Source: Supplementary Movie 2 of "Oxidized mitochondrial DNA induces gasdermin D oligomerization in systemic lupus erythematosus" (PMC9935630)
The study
The authors ask how neutrophils die and release DNA in lupus, and whether the pore-forming protein gasdermin D is involved, using patient cells and mouse lupus models, including imaging of the kidney in live mice.

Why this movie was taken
It shows a living, anaesthetised mouse with pristane-induced lupus (one pristane injection into the abdomen); Supplementary Movie 1 is the comparison mouse without lupus. The exposed kidney is filmed by two-photon microscopy, at a glomerulus and the tissue around it. Texas Red-dextran (70 kD), shown here in magenta, labels the inside of blood vessels. AF488 anti-Ly6G antibody (green) labels neutrophils; the paper does not say what any other green signal is. Both were injected into the blood 10 min before imaging. Single panel. The printed clock runs from 00:00 to 03:18, apparently min:s (units not stated). Scale bar 50 µm.

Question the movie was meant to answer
Where are neutrophils in the kidney of a lupus-model mouse, how many are there, and how do they behave over time?

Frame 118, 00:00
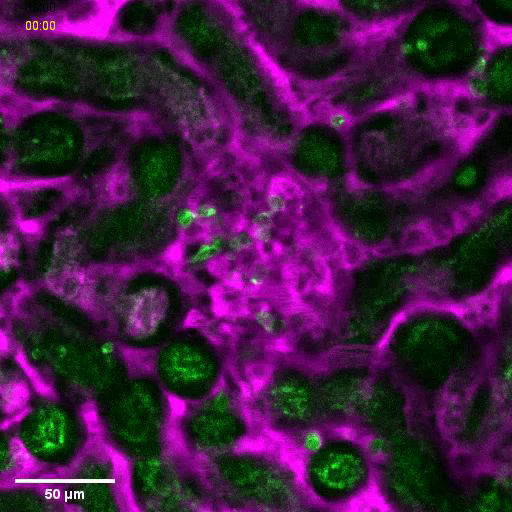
A living kidney filters blood here in a glomerulus, a knot of looping capillaries whose endothelium, basement membrane and podocytes normally hold back cells and most large proteins while fluid passes to the tubules. Blood leaving the knot continues into the capillaries between tubules. The 70-kD dextran marks plasma, filling the tuft and the channels that wrap the dark-rimmed tubules, so these vessels are perfused; dark gaps within the plasma are probably blood cells that exclude it.

In other work, neutrophils patrol healthy glomeruli, pausing or crawling before leaving, and inflammation lengthens their stay. The movie asks whether they gather and linger in pristane-induced lupus, where immune complexes could hold them.

Already several Ly6G-positive cells sit in the tuft: two compact ones, roughly 8 µm across, lie close together near its edge, beside one stretched to about 17 µm, perhaps squeezed along a capillary or crawling. Fainter bodies deeper in the tuft may be weakly labelled or out-of-focus neutrophils. A few rounded cells lie in the vessels between tubules. The broad signal inside tubules is not neutrophils; it is probably autofluorescence or filtered dye. One frame cannot separate held cells from passing ones, nor show cell death.

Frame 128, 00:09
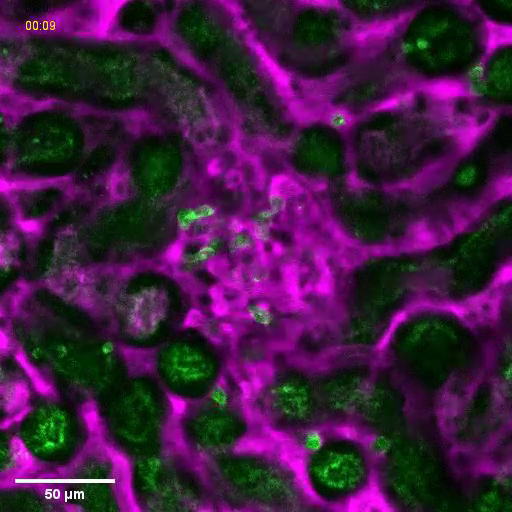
Neutrophils are being held in the glomerulus, not just carried through it. If the clock reads min:s, 9 s have passed. In other work, flowing blood crosses the tuft in about a second or less, yet the pair near its edge and the stretched cell beside them stay within about a cell's width of where they were. Adhesion to the capillary wall probably holds them, through integrins and perhaps immune complexes, though cells wedged in narrow loops would look similar.

Held does not mean still. A cell in the lower tuft, oblique and about 12 µm long, shifts 3–4 µm, and a neutrophil in a narrow vessel between two tubules moves about 3 µm toward a fainter rounded body. Both are slow enough for crawling. Most other rounded cells between the tubules stay put.

The pair is now joined by a Ly6G-positive bridge, so the cells may be touching or spreading toward each other. Ly6G signal also rises in the lower cell and in a central body, which supports the idea that they are neutrophils. Upper capillary loops sharpen too, so a small focus shift may explain part of this. No cell visibly bursts, and steady Ly6G cannot show whether death has begun.

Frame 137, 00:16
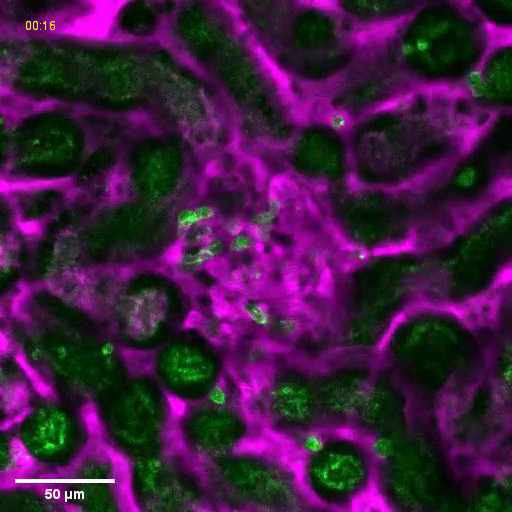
Neutrophils remain held in the glomerulus, while one between the tubules crawls. That cell, in the narrow vessel away from the tuft, advances about another 4 µm and begins to overlap the fainter rounded body ahead of it, making roughly 8 µm since the start. This is far slower than flow, so it is probably crawling along the vessel wall, or one long neutrophil drawing up its tail. The other cells between tubules largely stay put.

The lower-tuft cell keeps its oblique shape, about 13 µm long, and moves only about 1 µm, pausing after its earlier shift. A fainter Ly6G-positive body appears beside it by 00:13 and persists, so it either arrived or came into focus. The edge pair keeps its bridge and now reads as one continuous body, so it could be a single elongated neutrophil rather than two.

At the tuft's margin, where a narrow vessel joins it, a small Ly6G-positive spot appears at 00:14 and is still there at 00:16. It is smaller than a whole neutrophil, perhaps the edge of one or a fragment. Dextran in the adjoining vessel dims, then brightens strongly by 00:15, suggesting plasma with fewer red cells. A cell partly plugging the junction could do this, but the vessel's brightness was already fluctuating, so uneven flow is enough.

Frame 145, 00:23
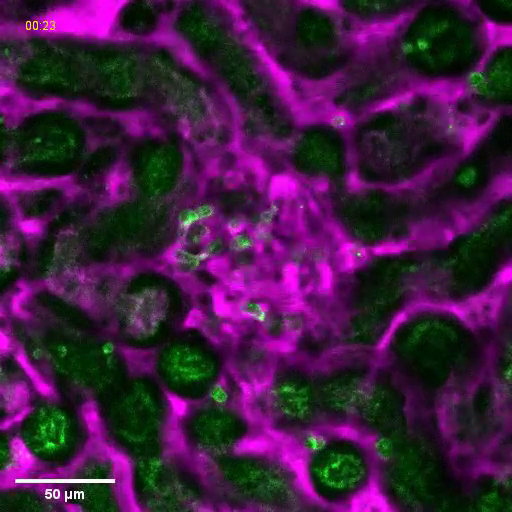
The held neutrophils keep remodelling against the capillary walls, and one is crawling, which fits active adhesion better than passive wedging, though neither is proved. The lower-tuft cell bends and moves about 2 µm farther the same way, some 6 µm since the start, or roughly 15 µm per minute; its faint neighbour persists. At the tuft edge, the pair separates into two lobes again while staying joined, so one cell or two is still open. Just below, the stretched Ly6G-positive bodies rearrange into an arc around a roughly 10 µm space by 00:22, probably neutrophils lining a capillary loop, although a focus shift could add to this.

By contrast, a pale-rimmed body about the size of a cell shows in the bright upper loop only at 00:19, perhaps a leukocyte swept through.

The small Ly6G spot at the marginal junction persists while dextran in the adjoining vessel dims, then recovers by about 00:20. A fixed plug therefore looks unlikely, and intermittent flow is enough. No neutrophil visibly ruptures. Between the tubules most stay put, one becoming irregular in outline, and the crawling one rounds up and slows.

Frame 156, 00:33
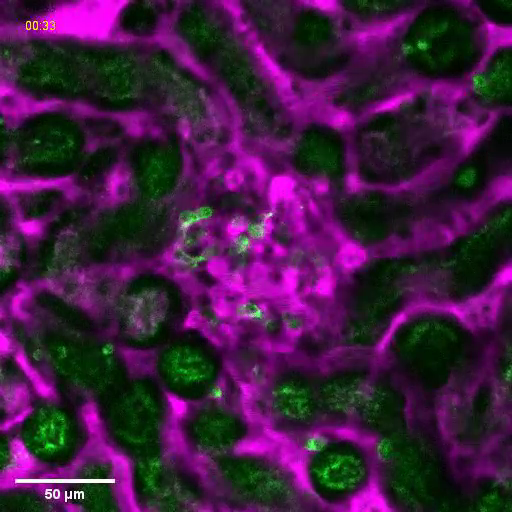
Neutrophils in the glomerulus stay held, and a second one now shows clearly beside the central cell. Until 00:27 only a faint, stretched streak lay there. It rounds up by 00:29 and gains Ly6G signal to become a body about 8 µm across by 00:33, still drawn out into a thin, bright tip. This could be a neutrophil pulling in its tail, as crawling cells do, or one sliding into the imaged plane.

A small focus shift probably contributes, because tiny bright spots in separate vessels, including the one at the marginal junction, vanish at about 00:28, while a faint body in the lower tuft sharpens. The junction is now an open, plasma-filled lumen, yet the adjoining vessel does not brighten, which further weakens the plug idea.

The edge pair and the arc below it persist, and the lower-tuft cell bends without leaving. Between the tubules, one neutrophil near the tuft shrinks to a small remnant, probably by moving out of plane, since no rupture is visible.

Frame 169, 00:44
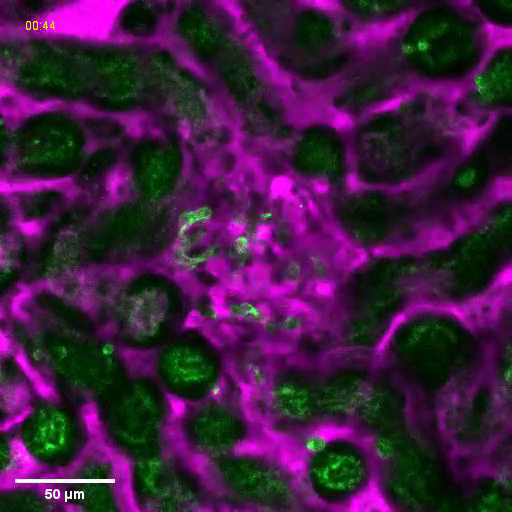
Neutrophils at the glomerular edge stay held for another 11 s and become a nearly continuous C. The edge pair loses its lobes, draws out and almost meets the arc below, so Ly6G signal now curves for roughly 28 µm around a dark space. That is long for one neutrophil, so probably two or more cells line the same capillary loop.

The lower-tuft cell keeps crawling: it stretches to about 15 µm and its centre is now about 9–10 µm from where it began, a mean of roughly 13 µm per minute.

In the centre, one neutrophil stays put while its neighbour fades from about 00:36 until only the tip remains at 00:44. The tip stays where it was, so this is probably the cell body leaving the imaged plane, by crawling or a focus shift; it does not show rupture. The earlier idea of a tail being pulled in is weakened.

Two faint bodies emerge deeper in the tuft by about 00:39, as upper loops change and the marginal junction narrows, so a focus shift probably contributes. Their weak signal does not prove they are neutrophils. Between the tubules, most neutrophils stay put.

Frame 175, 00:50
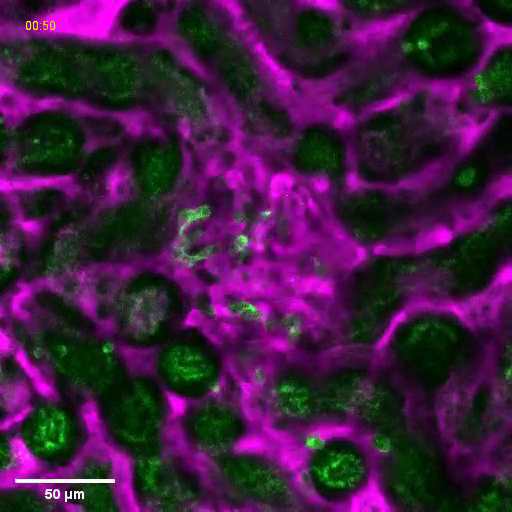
Neutrophils at the glomerular edge and centre stay held for another 6 s, so adhesion or trapping now outlasts the whole 50 s filmed so far. The C keeps its place, while its upper part becomes two-lobed again with only a thin link to the arc below. That suggests neighbouring neutrophils in contact, or one bending along a capillary, rather than a growing strand of released DNA, which Ly6G would not identify anyway.

The central neutrophil and the separate bright tip persist, and a faint Ly6G-positive body emerges just above that neutrophil from about 00:47. Lower in the tuft, another weak body gains signal, while one of the two deeper bodies fades by 00:50. Crawling into and out of plane or a small focus shift could explain both.

Dextran rises in the vessel at the marginal junction within about a second and stays mostly bright, again fitting intermittent plasma-rich flow. Nearby neutrophils show no matching change, and those between tubules stay put.

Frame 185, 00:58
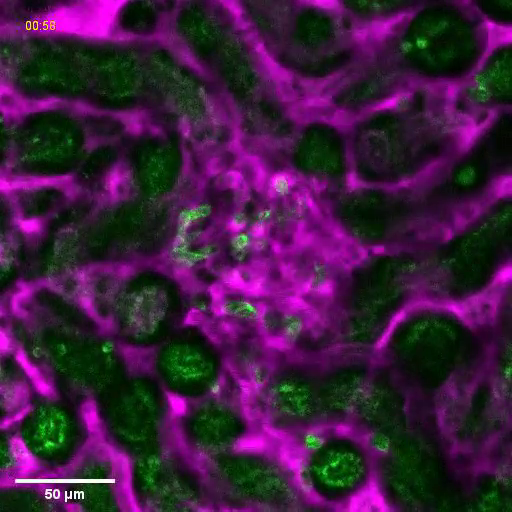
A new cell appears in a bright capillary loop of the upper glomerulus while the established neutrophils stay held. The body, about 8 µm across with some Ly6G-channel signal, is absent at 00:56 and fills the loop at 00:58. That is fast enough for arrival in flowing blood, so it is probably a leukocyte, perhaps a neutrophil, in the loop where a pale body passed at 00:19. Whether it will stick cannot be told yet.

Over the same 2 s, dextran drops sharply along the vessel beyond the marginal junction, probably as red cells displace plasma there. Neighbouring loops also change, so a shared flow change or slight tissue movement could link the two events; the new cell need not cause the dimming.

The edge neutrophils keep their C but show a short inward projection by 00:58. The lower-tuft cell lengthens to about 17 µm, its brighter rim fitting Ly6G on an intact cell surface, though this does not exclude early membrane pores.

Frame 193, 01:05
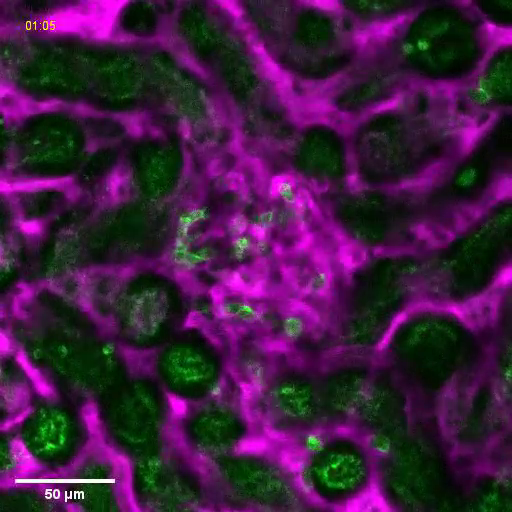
The newcomer in the upper glomerular loop has arrested: it stays for the next 7 s, long beyond a normal transit through the tuft. It moves only about 4 µm, mostly within the first 2–3 s, and becomes a narrower, slightly elongated body with clearer Ly6G signal, so it is now probably a neutrophil. Fast arrival followed by a short slide and stop fits capture on the endothelium, though lodging at a narrowing would look similar. Bright dextran still surrounds part of it, so it does not exclude plasma from the loop.

Two faint bodies lower and at the side of the tuft also sharpen, one into a rounded, Ly6G-rimmed cell about 8 µm across, supporting their identity as neutrophils. The faint body above the central neutrophil fades, so focus probably contributes to both changes.

The edge C persists but loses its inward projection. Ly6G signal in the lower-tuft cell concentrates toward one end without visible rupture, perhaps through polarisation or tilting. Neutrophils between tubules stay put.

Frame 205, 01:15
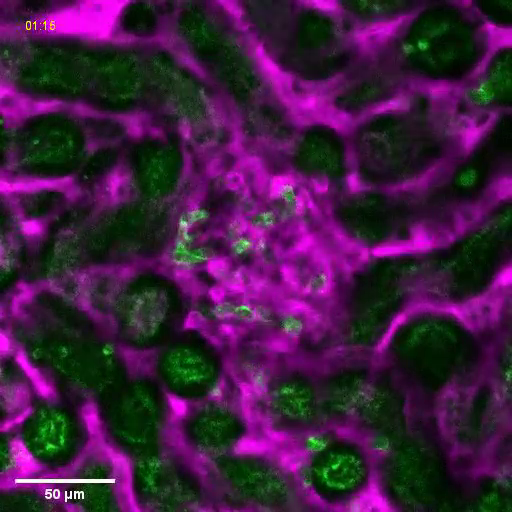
The upper-loop newcomer is now held as a neutrophil-like, Ly6G-positive cell: 17 s after it appeared, it has crept only another 2 µm and is more elongated. A brief pause in transit is now less likely, and adhesion with slow crawling fits well, although lodging in a narrow loop remains possible.

The bright tip beside the central neutrophil becomes a whole cell again. From about 01:05 it widens in place, and by 01:11 it is a Ly6G-outlined body about 10 µm across. The tip had stayed there since its cell body faded, so this is probably the same neutrophil returning to the imaged plane and need not be recruitment. The faint body nearer the central neutrophil does not return.

In the edge C, Ly6G has been shifting from the upper arm to the side and lower arm since about 00:44, as if a neutrophil were creeping along the loop, though a change in focus could contribute. The lower-tuft signal draws out into a thin, uneven band of about 25 µm, probably a stretched neutrophil beside its faint neighbour; nothing shows rupture.

Dextran brightens at the marginal junction by 01:07, then along the adjoining vessel by 01:09, and stays high. This could be plasma-rich blood leaving the tuft, while held neutrophils stay in place.

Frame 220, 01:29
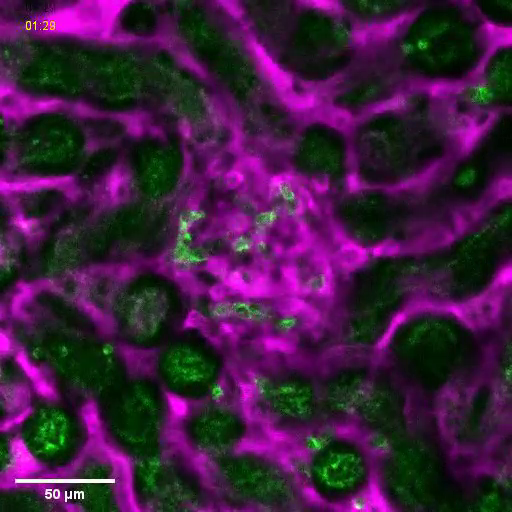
The upper-loop newcomer has now been held for about 31 s. It shifts by only 1–2 µm more and lies obliquely along its capillary, about 11 µm long. Ly6G outlines a darker interior from about 01:22, as expected for surface label on an intact neutrophil, although small membrane pores would not show. The neutrophil below it keeps its place and stretches slightly, so both look adherent, though snug lodging could do the same.

In the lower tuft, Ly6G now outlines a body or chain about 28 µm long around dark interiors. Two neutrophils end to end in one capillary seem likelier than the single stretched cell suggested earlier. The edge C fills in along its side without spreading.

Beyond the marginal junction, dextran falls by 01:17 and dark gaps cross the vessel, so red cells have probably replaced the plasma-rich blood while these neutrophils stay. Between tubules, a compact Ly6G-positive spot returns by 01:26 just beside the tuft, where a neutrophil had shrunk to a small remnant at about 00:28–00:33. The remnant never left, so this is probably the same cell coming back into the imaged plane.

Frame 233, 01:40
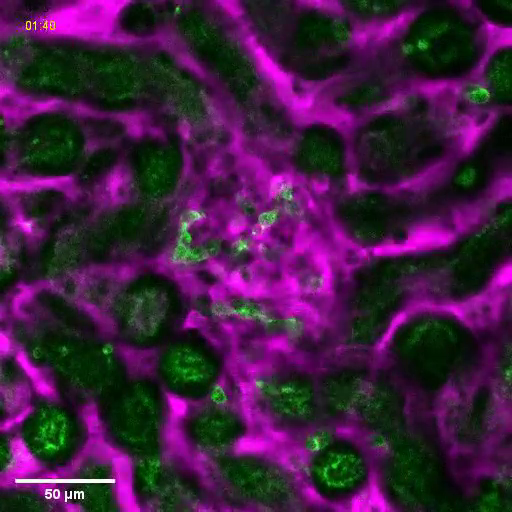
Neutrophils remain held in the glomerulus for another 11 s, now touching or overlapping along longer stretches of capillary. In the lower tuft, the compact Ly6G-positive cell beside the long chain widens from about 9 to 14 µm between 01:32 and 01:35, dims, and meets the chain's end. It could be flattening along the capillary wall, but an upper loop vanishes and a faint body appears above the central neutrophils at the same time, so a focus shift probably contributes. The dimming is therefore weak evidence for cell death, and no cell visibly bursts.

At the tuft edge, the lower arm of the C reaches about 7 µm farther inward by 01:40, perhaps a neutrophil extending or crawling. The upper-loop newcomer, now held for 42 s, shortens as plasma brightens just above it, so it may partly obstruct flow there.

Beyond the marginal junction, dextran surges after 01:38 without displacing these cells. Between tubules, neutrophils also stay, one rounding into an oval with Ly6G at its rim.

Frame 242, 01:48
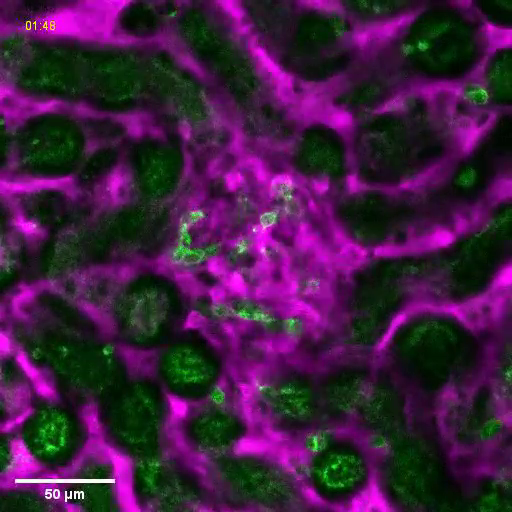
A probable new neutrophil arrives and stops in the tissue between tubules, while the glomerular neutrophils stay held for another 8 s. Well away from the tuft, nothing is visible at 01:40, only a sliver at 01:41, and a whole Ly6G-positive body about 12 µm long at 01:42. It then moves no more than 1–2 µm by 01:48. A full-sized cell appearing within about a second is too fast for crawling, and its neighbours barely change, so delivery by flow and arrest in a capillary fit best; a local focus jump is less likely.

In the lower tuft, the compact cell that had widened toward the chain is again rounder, brighter and separated from it. This weakens the idea of flattening and favours reversible shape change or focus; the earlier dimming was not lasting loss of Ly6G. The neutrophil below the upper-loop newcomer rounds into a Ly6G ring, fitting an intact surface. The newcomer has now stayed about 50 s, and the edge C keeps its inward arm.

The dextran surge beyond the marginal junction collapses by 01:41 and partly recovers, again without moving these cells.

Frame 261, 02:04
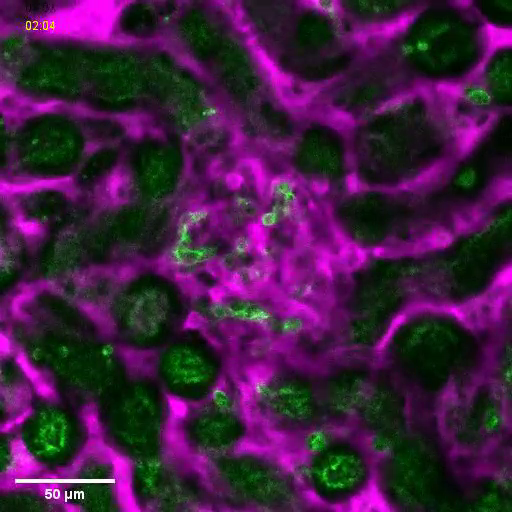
Two neutrophils in the upper glomerulus now seem to lie along one capillary path. The newcomer, held for about 66 s, regains clear Ly6G signal from about 01:51 and reaches toward the neutrophil below, so labelled cell surface runs unbroken for roughly 27 µm. The lower cell stays put and turns from a ring into a more compact body. The newcomer may be extending toward its neighbour, or a faint cell between them may be entering the imaged plane; contact is not proved.

Focus probably contributes: the central neutrophil keeps fading, a small bright spot between it and the upper pair is lost, and weak bodies appear just below. The edge C and the lower-tuft chain stay in place; the C's upper arm, which had dimmed gradually over the first minute and a half, now changes little. None of this shows cell death.

Between tubules, a neutrophil just below the tuft lengthens to about 10 µm. The recent arrival farther away rounds up and shifts 4–5 µm, which fits slow crawling. Dextran beyond the marginal junction peaks near 01:53 and falls without dislodging the glomerular cells.

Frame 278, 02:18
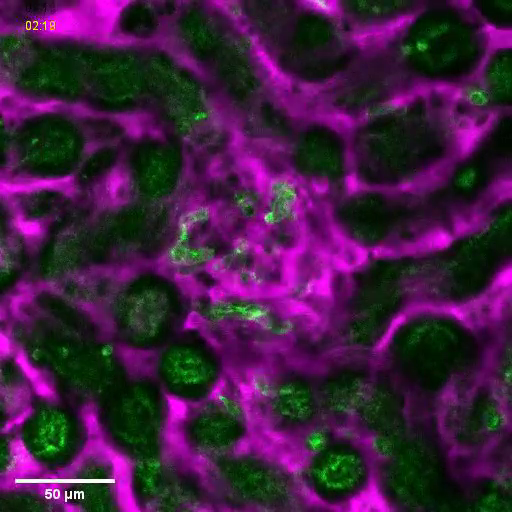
The glomerular neutrophils stay held for another 14 s, while one in the lower tuft seems to crawl along its capillary. After about 02:11, this compact Ly6G-positive cell thins, stretches and shifts roughly 6 µm toward the chain, nearly meeting its end by 02:18. The gradual, directed shift fits crawling, although part of the cell leaving the imaged plane could add to the effect.

In the upper tuft, the newcomer, now held for about 80 s, and the neutrophil below it form one broader body. This supports close contact or overlap, but not fusion. Beside them, a faint body becomes a Ly6G outline around a dark interior, probably a neutrophil entering focus. The edge C keeps its place, its upper arm still dimmer than at the start and its lower arm brighter, so label has moved within the group and has not been lost.

At about 02:14, dextran brightens in loops on the junction side of the tuft and, more briefly, in the vessel beyond, without dislodging these cells; plasma still flows around them. Between tubules, the neutrophil below the tuft draws out into a thin streak and fades, probably stretching and moving out of plane, with no rupture visible.

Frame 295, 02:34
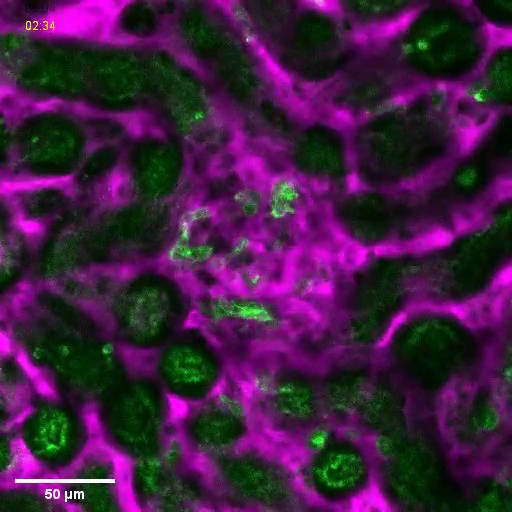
In the lower glomerulus, the neutrophil that was stretching toward the chain can no longer be seen as a separate body. From about 02:24 its thin outer end fades while Ly6G at the chain's near end extends and brightens, forming a band of roughly 33 µm by 02:34. It has probably crawled up against its neighbours, though it could have left the imaged plane; neither reading means fusion or death.

In the upper tuft, the newcomer, now held for about 96 s, and its partner become more compact. Their lower tip draws in by about 4 µm, and a small side projection appears by 02:26 and persists, fitting adherent cells reshaping against a capillary wall. The edge C stays put.

At the marginal junction, dextran rings a dark centre about 5 µm wide for several seconds around 02:18–02:24, then fills it by 02:26. A similar dark centre showed there at about 01:35–01:44, so an unlabelled blood cell may pause at this spot, or a tissue fold may slip in and out of focus. Between tubules, one ring-like neutrophil becomes irregular, without visible rupture.

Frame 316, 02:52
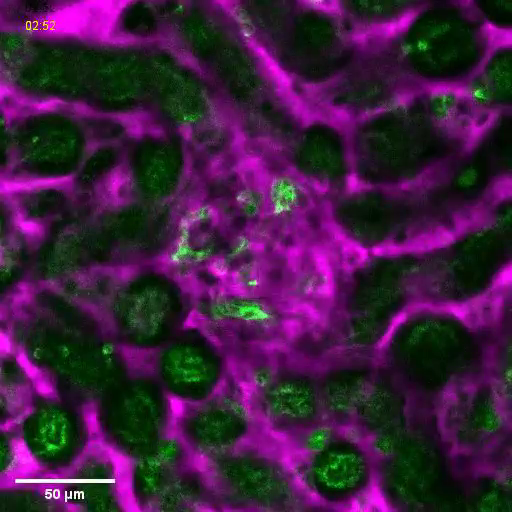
The neutrophils in the glomerulus stay held for another 18 s, while a probable neutrophil joins those in the vessels between tubules. Well away from the tuft, a trace of Ly6G signal at 02:34 strengthens over about 6–8 s into a body roughly 10 µm across, which then stays put. Its gradual emergence from a faint trace fits crawling into the imaged plane better than sudden delivery by flow, though a focus shift could add to it, since other faint bodies between tubules also sharpen.

In the upper tuft, the newcomer, now held for about 114 s, and its partner draw together into a rounder mass with a short lower tail. This could be continued retraction or tighter overlap; the strong Ly6G signal gives no sign of rupture. The lower-tuft band shortens by about 4–5 µm but stays in place, and just above it a small spot of intense Ly6G strengthens, perhaps the edge of another neutrophil.

Beyond the marginal junction, dextran stays high until about 02:46, then falls by 02:50. At the junction a dark centre returns by about 02:43 and is still there at 02:52. A freely flowing red cell would not wait that long, so an unlabelled blood cell may be held, or tissue may fill that spot.

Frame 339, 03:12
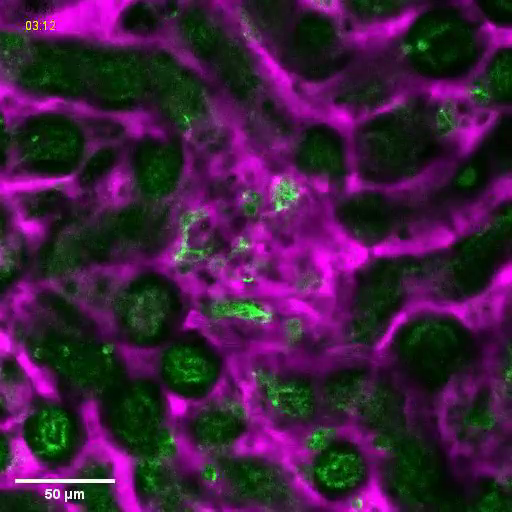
Between tubules, the neutrophil that emerged at 02:34 now crawls. From 02:52 to 03:06 it moves about 7 µm while lengthening to some 15 µm, roughly 30 µm per minute, then stops. Farther away, a whole Ly6G-positive body about 10 µm long appears within about a second at 03:08–03:09 and has held for 3 s by 03:12. That speed fits delivery by flow and arrest, though it is too early to exclude passing.

The neutrophils in the glomerulus stay held for another 20 s; the upper-loop newcomer has remained for about 134 s, long enough to make adhesion or trapping far likelier than passage. Its clustered partner, the edge C and the lower-tuft band keep their places with small changes in outline.

Just beyond that band, a weak Ly6G-channel body emerges at about 03:01–03:05 and becomes roughly 7 by 11 µm by 03:12. It lies where the compact cell sat before it seemed to join the band, so it could be that neutrophil returning to the imaged plane, which weakens the joining idea; a different cell is also possible.

Just below the tuft, the rounded neutrophil loses its ring shape from about 03:01 and is replaced by an oblique streak along a tubule, probably stretching to crawl; no rupture is visible. Plasma fills the marginal junction more fully, so perfusion continues around the held cells.

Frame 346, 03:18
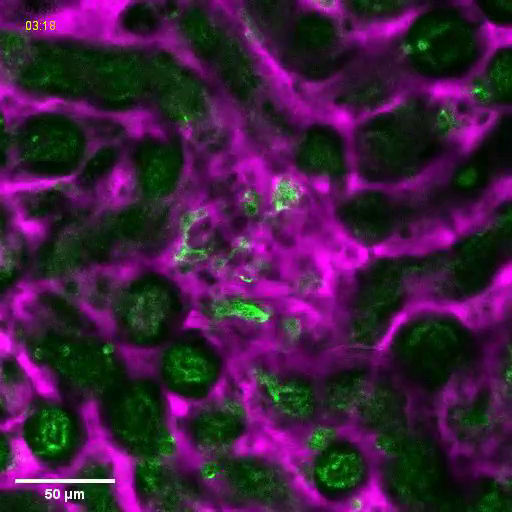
The glomerular neutrophils are still held as the movie ends. The upper-loop newcomer has stayed for about 140 s and remains pressed against its partner, while the edge C and lower-tuft band change only slightly in outline. The weak body beyond that band persists with slightly clearer signal, so it was not a brief passer-by. The compact body that appeared between tubules at 03:08–03:09 has not moved on, so it has arrested, while the streak below the tuft stays stretched along its tubule.

At the marginal junction, a dark centre about 5 µm wide shows again by 03:18 and the vessel beyond dims slightly. It has come and gone at this spot several times, once for more than 20 s, so a blood cell pausing there or tissue moving through focus is likelier than one passing red cell.

Over the movie, most glomerular neutrophils stayed and reshaped despite fluctuating flow, and a few crawled several micrometres, which fits adhesion with limited crawling. Staying for minutes is not itself abnormal: in healthy mouse glomeruli, adherent neutrophils remain about 3.5 min on average [PMC10909409]. None visibly ruptured, but Ly6G cannot report gasdermin D pores or released DNA, and linking this to lupus requires the comparison mouse.

